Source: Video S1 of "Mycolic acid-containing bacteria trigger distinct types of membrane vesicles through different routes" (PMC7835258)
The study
The authors expose Corynebacterium glutamicum, a bacterium with an outer mycomembrane around a thick cell wall, to different stresses and study whether and how membrane vesicles are made.

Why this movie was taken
It is the live-cell imaging of the DNA-damage condition. The cells are treated with mitomycin C (MMC), a genotoxic compound; the strain is probably wild type ATCC13032, but the caption does not say so. White is FM4-64, which stains membranes. Green is SYTOX green, a dye that does not cross intact membranes, so it reports cells whose membrane is impaired. The two are merged in a single panel, taken by confocal microscopy with an Airyscan detector. Printed clock: 0 to 260 min over 14 frames, about 20 min apart if evenly spaced. Scale bar 2 µm. Any yellow arrow was added by the authors and is not signal.

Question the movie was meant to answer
What happens over time to the shape, membranes and membrane integrity of MMC-treated cells, and do they release membrane vesicles?

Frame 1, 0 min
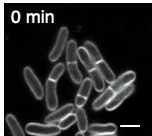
These *Corynebacterium glutamicum* cells were growing and dividing up to this point, and most look intact, with little DNA damage yet visible in their envelopes. Each rod has a plasma membrane enclosed by peptidoglycan, arabinogalactan and an outer mycolic acid membrane. In this genus, new wall is known to be inserted at the poles, and daughters separate after a septum crosses the cell. FM4-64 follows the rods in smooth, continuous outlines, and several carry a complete crosswall, brighter than the side walls probably because two membranes lie back to back there. One central cell has its septum well off the middle, which fits the loose division-site placement known in this species [PMC3566199]. Only the overlapping pair at the edge of the cluster shows a trace of SYTOX green, so its barrier may already be slightly impaired; the other cells exclude the dye. I see no clear vesicles or internal membrane whorls.

Mitomycin C crosslinks DNA. In other work such damage activates the SOS response, which in this species switches on the division suppressor DivS and can induce the CGP3 prophage [PMC6173762]. The movie tests whether such damage reaches the envelope: whether cells elongate, remodel their membranes, become permeable or burst, and whether vesicles arise from living or dying cells. Clock zero may not be the moment of drug addition, so existing septa cannot show that division is still being initiated.

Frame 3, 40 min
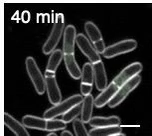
The cells are still growing and dividing, so any DNA damage has not yet stopped the envelope machinery. One septated pair splits between 20 and 40 min, its daughters swinging apart at an angle. This fits the V-snapping of this species, where separation around a finished septum takes only about 10 ms [PMC4999543]. New crosswalls form, so septation is still being started or completed, but some are misplaced: one fresh daughter is closing a septum near its new pole, and the bent cell adds a second septum beside its first, cutting off a very short compartment. Possibly the damaged chromosomes segregate poorly; in this species, mutants with segregation defects misplace septa and cut off DNA-free cells [PMC3566199].

Three cells now carry faint SYTOX green beside or around midcell: the pair that already showed a trace, and a septate cell that joined them by 20 min. Because SYTOX binds DNA, this is probably slight entry reaching the nucleoids. These cells keep smooth FM4-64 outlines, and the septate one has grown from about 4.4 to 5.5 µm since 0 min, so they are not lysed. No vesicles are visible.

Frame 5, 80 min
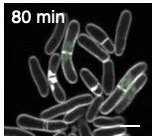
Membrane is now building up beside septa, the first clear envelope defect in this movie. In the bent cell, by 60 min FM4-64 fills much of the short compartment and forms wedges beside both crosswalls, with a patch along the lower compartment's side. The central cell with the strongly off-centre septum follows by 80 min, its straight crosswall thickening into a wedge as the cell tilts away from its neighbour. That septum was already there at 0 min, so a crosswall made before or early in the treatment can become a site of damage. Probably plasma membrane folds or piles up where septation goes wrong, though a local breach giving FM4-64 better access could add to the signal. Neither cell shows SYTOX green, but a short compartment lacking DNA would stay dark even if leaky. No separate vesicles are clearly resolved.

Elsewhere, partial septa close, including the polar septum of the recently freed daughter, which is still a clean line. One septated pair bends apart, and that daughter's sister lengthens, so growth and division continue. Another cell now shows two closely spaced crosswalls. The SYTOX-positive cells brighten slightly and the septate one reaches about 6.2 µm without collapsing, so weak dye entry and membrane build-up are so far separate.

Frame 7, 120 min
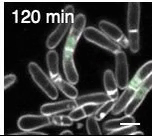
Membrane remodelling is spreading to cells that looked normal at 80 min. By 100 min FM4-64 marks a compact mass in the short compartment of the daughter with the polar septum, and another rod gains a subpolar focus that has enlarged by 120 min. The mass then loosens, as does the deposit in the bent cell, so these deposits can reorganise. In the cell with paired crosswalls, the smaller compartment fills with membrane foci and ring-like outlines by 120 min, while its neighbour widens from about 1.2 to 1.4 µm. Probably its plasma membrane is folding or vesiculating inside the wall. A rounded FM4-64 body, about half a micrometre across, lies free between the lower cells at 120 min; it could be shed membrane, but its source is not seen.

These remodelled cells remain SYTOX-negative, so DNA may be absent or degraded, or dye entry blocked. The three SYTOX-positive cells brighten mainly around midcell, probably as more dye reaches compact nucleoids, and the septate one still lengthens, to about 7.3 µm, without its crosswall splitting. In one of the pair, signal stops at the septum: the other compartment may be intact or lack DNA. Elsewhere, new crosswalls close, one with small ring-like membranes beside it, so damage remains uneven.

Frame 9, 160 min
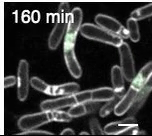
Membrane build-up now outpaces the other damage and no longer looks tied to septa. In the bent cell, FM4-64 deposits expand from the short compartment into both flanking ones by 140 min, then form thick blocks with dark gaps by 160 min. Beside it, a previously smooth rod gains a flat patch along its side wall by 140 min, with no crosswall in view. This weakens my idea that misplaced septation is the main trigger; a local wall lesion or disturbed membrane synthesis could also start it. Probably these are stacked or folded membranes held inside the wall, and no vesicle is seen leaving a cell.

The loosened mass in the daughter with the polar septum recondenses, so remodelling is not one-way. These cells stay SYTOX-negative. The septate SYTOX-positive cell holds about the same midcell signal as at 120 min and about the same length, near 7.2 µm, after growing steadily before. Its envelope extension has apparently stopped although it has not collapsed, and its crosswall has not snapped. The other pair partly leaves focus, so its dimming is not recovery.

Division persists elsewhere: one septated pair snaps apart by 140 min, one daughter then showing membrane near its new pole, and a long cell adds a second crosswall by 160 min.

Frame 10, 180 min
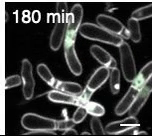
The envelope now fails outright in some cells, and membrane is seen attached outside a wall for the first time. In the paired-crosswall cell, the smaller compartment has lost most of its foci and rings, while an FM4-64-bright, knobbed stalk projects from its flank. The membranes that looked held inside the wall were probably pushed out through a local breach, although the exit itself falls between frames. A thin FM4-64 thread runs outward from beside the far pole of the ruptured long cell; it could be an extruded tubule.

That long cell, with its two crosswalls, breaks sharply out of line near the older one. SYTOX green appears in its middle compartment as FM4-64 brightens there and along the adjoining arm, so permeabilisation and membrane build-up now coincide. Rupture during V-snapping of a weakened wall would explain this, and displaced neighbours fit a sudden event. The very bright rounded compartment beside it probably belongs to the septate cell below, whose two halves have also swung apart.

The rod with the side patch turns wavy and narrower, suggesting turgor loss, yet stays SYTOX-negative. Other rods remain smooth.

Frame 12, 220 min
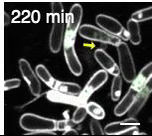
Lysis now reaches a rod that excluded SYTOX green until 200 min and looked smooth apart from thickened membrane at its septal pole. By 220 min its middle has narrowed from about 1.2 to 0.9 µm, consistent with turgor loss, and it holds faint scattered SYTOX green and ring-like membranes near that pole. A faint, rounded FM4-64 haze lies just outside it, where the authors' arrow points, with a dimmer cloud farther along; these are probably membrane released through a wall breach. In *Bacillus subtilis*, mitomycin C increases vesicle release, and a prophage endolysin makes wall holes through which membrane escapes from dying cells [PMC5589764]. Here CGP3 is only a guess: it is SOS-inducible, but described as inactive for lysis and virion production [PMC4446434].

In the ruptured central cell, FM4-64 fills one arm from the break toward its far pole, as expected if dye reaches inner membranes through the breach. The opposite arm stays dark inside beyond its crosswall, so septa can confine damage. The rounded compartment's membrane condenses into an internal body. The stalk and thread persist, and a second bright mass appears on the stalked compartment's other side.

Elsewhere, the bent cell gains a compact membrane block without SYTOX entry. The side-patch rod straightens by 200 min, so its waviness was not proof of lasting turgor loss.

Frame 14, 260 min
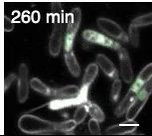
The lysing rod now loses its membrane barrier along its whole length. By 240 min FM4-64 floods the interior, outlining large rounded compartments, and SYTOX green, only faint and scattered at 220 min, is clear from end to end at 260 min, when the less saturated membrane signal no longer masks it. Outside, a small cluster of ring-like membranes appears by 240 min, the clearest one about 0.7 µm across, supporting vesicle release from this dying cell. The rings lie more than a micrometre from the 220 min haze, which has gone, so they either drifted or are a new release. Because haze came before the flooding, a small breach probably widened. The plasma membrane is likely fragmenting and resealing into vesicles, inside and out.

The rod keeps its shape and much stainable DNA at 260 min, so its wall has not collapsed. This resembles the dying cells of *Bacillus subtilis*, which vesiculate inside a largely intact wall [PMC5589764], rather than explosive lysis. SYTOX spreads between dark round gaps rather than forming a midcell band, suggesting dispersed DNA. The sister beyond its septal pole still excludes the dye.

The extruded stalk shortens to a knob by 240 min, while the thread persists and shifts with the ruptured arm. At 260 min the focus shifts, so fainter deposits and vesicles are not evidence of repair or loss. The right-hand lower cell still holds midcell SYTOX, and many rods remain SYTOX-negative.

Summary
*Corynebacterium glutamicum* grows by inserting wall at its poles and divides by building a septum, then snapping apart. Mitomycin C crosslinks DNA, and envelope damage appeared late and unevenly. Until 40 min cells grew and divided almost normally, although some septa closed off very short compartments and three cells took up faint SYTOX green, two of them from the start. From 60 to 80 min FM4-64-stained membrane accumulated beside septa, one of which predated the movie. By 120 to 160 min it also appeared near poles and along a side wall, usually without SYTOX entry. By 180 min a long, multiseptate cell broke and took up SYTOX, while a neighbour carried an external membrane stalk. Between 200 and 260 min a rod narrowed, became permeable along its length, filled with rounded membrane compartments and had small membrane rings outside it. It kept its rod shape, so the wall probably leaked locally while the plasma membrane fragmented and resealed. Many other rods remained smooth and SYTOX-negative.

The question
The movie answers this partly. Cell shape changes through lengthening, extra septa, local widening and bending at breaks. Membranes accumulate inside cells (from 60 min), and the barrier weakens either slowly around midcell or more suddenly in the broken cell (180 min) and the lysing rod (220 to 260 min). Vesicle release is best supported beside that rod, with haze at 220 min and rings at 240 min, though the two lie more than a micrometre apart. The stalk at 180 min shows membrane extrusion. Vesicles therefore probably come from dying cells, but the exit falls between frames, few events are seen, and a free membrane body at 120 min has no known source. In the same study's other movies, penicillin-treated cells put out membrane at their poles within 90 min and biotin-limited cells keep dividing; neither shows internal membrane masses or rupture. That suggests these belong to the mitomycin C condition, but without an untreated control the drug cannot be proved the cause, nor can phage induction or endolysin be tested.

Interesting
1. Large membrane deposits form in cells that show no SYTOX. Membrane synthesis may outpace wall growth, or these compartments may lack DNA and stay dark even when leaky; where FM4-64 saturates, the merged display could also hide weak SYTOX. The dissociation holds outside the brightest deposits, but its cause is uncertain. Electron tomography, with a DNA stain and a membrane-potential dye, could separate these options.

2. SYTOX stays in a midcell band for over three hours in cells that do not collapse, but spreads along the lysing rod. One such cell grew from about 4.4 to 7.3 µm by 120 min while faintly stained, then stopped, never splitting at the crosswall it had from the start. Weak signal is therefore not death: biotin-limited cells in the companion movie divide with faint diffuse signal, though display scaling may differ. Limited leakage may reveal a compacted, crosslinked nucleoid, whereas lysis disperses DNA. I am moderately confident in the patterns, less so in the explanation. A labelled nucleoid protein, RecA and prophage reporters, and a CGP3-deleted strain would test it.

3. Septa seem to confine damage: one arm of the broken cell fills with FM4-64 while the other stays dark beyond its crosswall at 260 min. Extra septa might spare a compartment, though whether it remains alive is unknown. Cytoplasmic GFP, photobleaching and regrowth after drug washout could show whether it is sealed and viable.

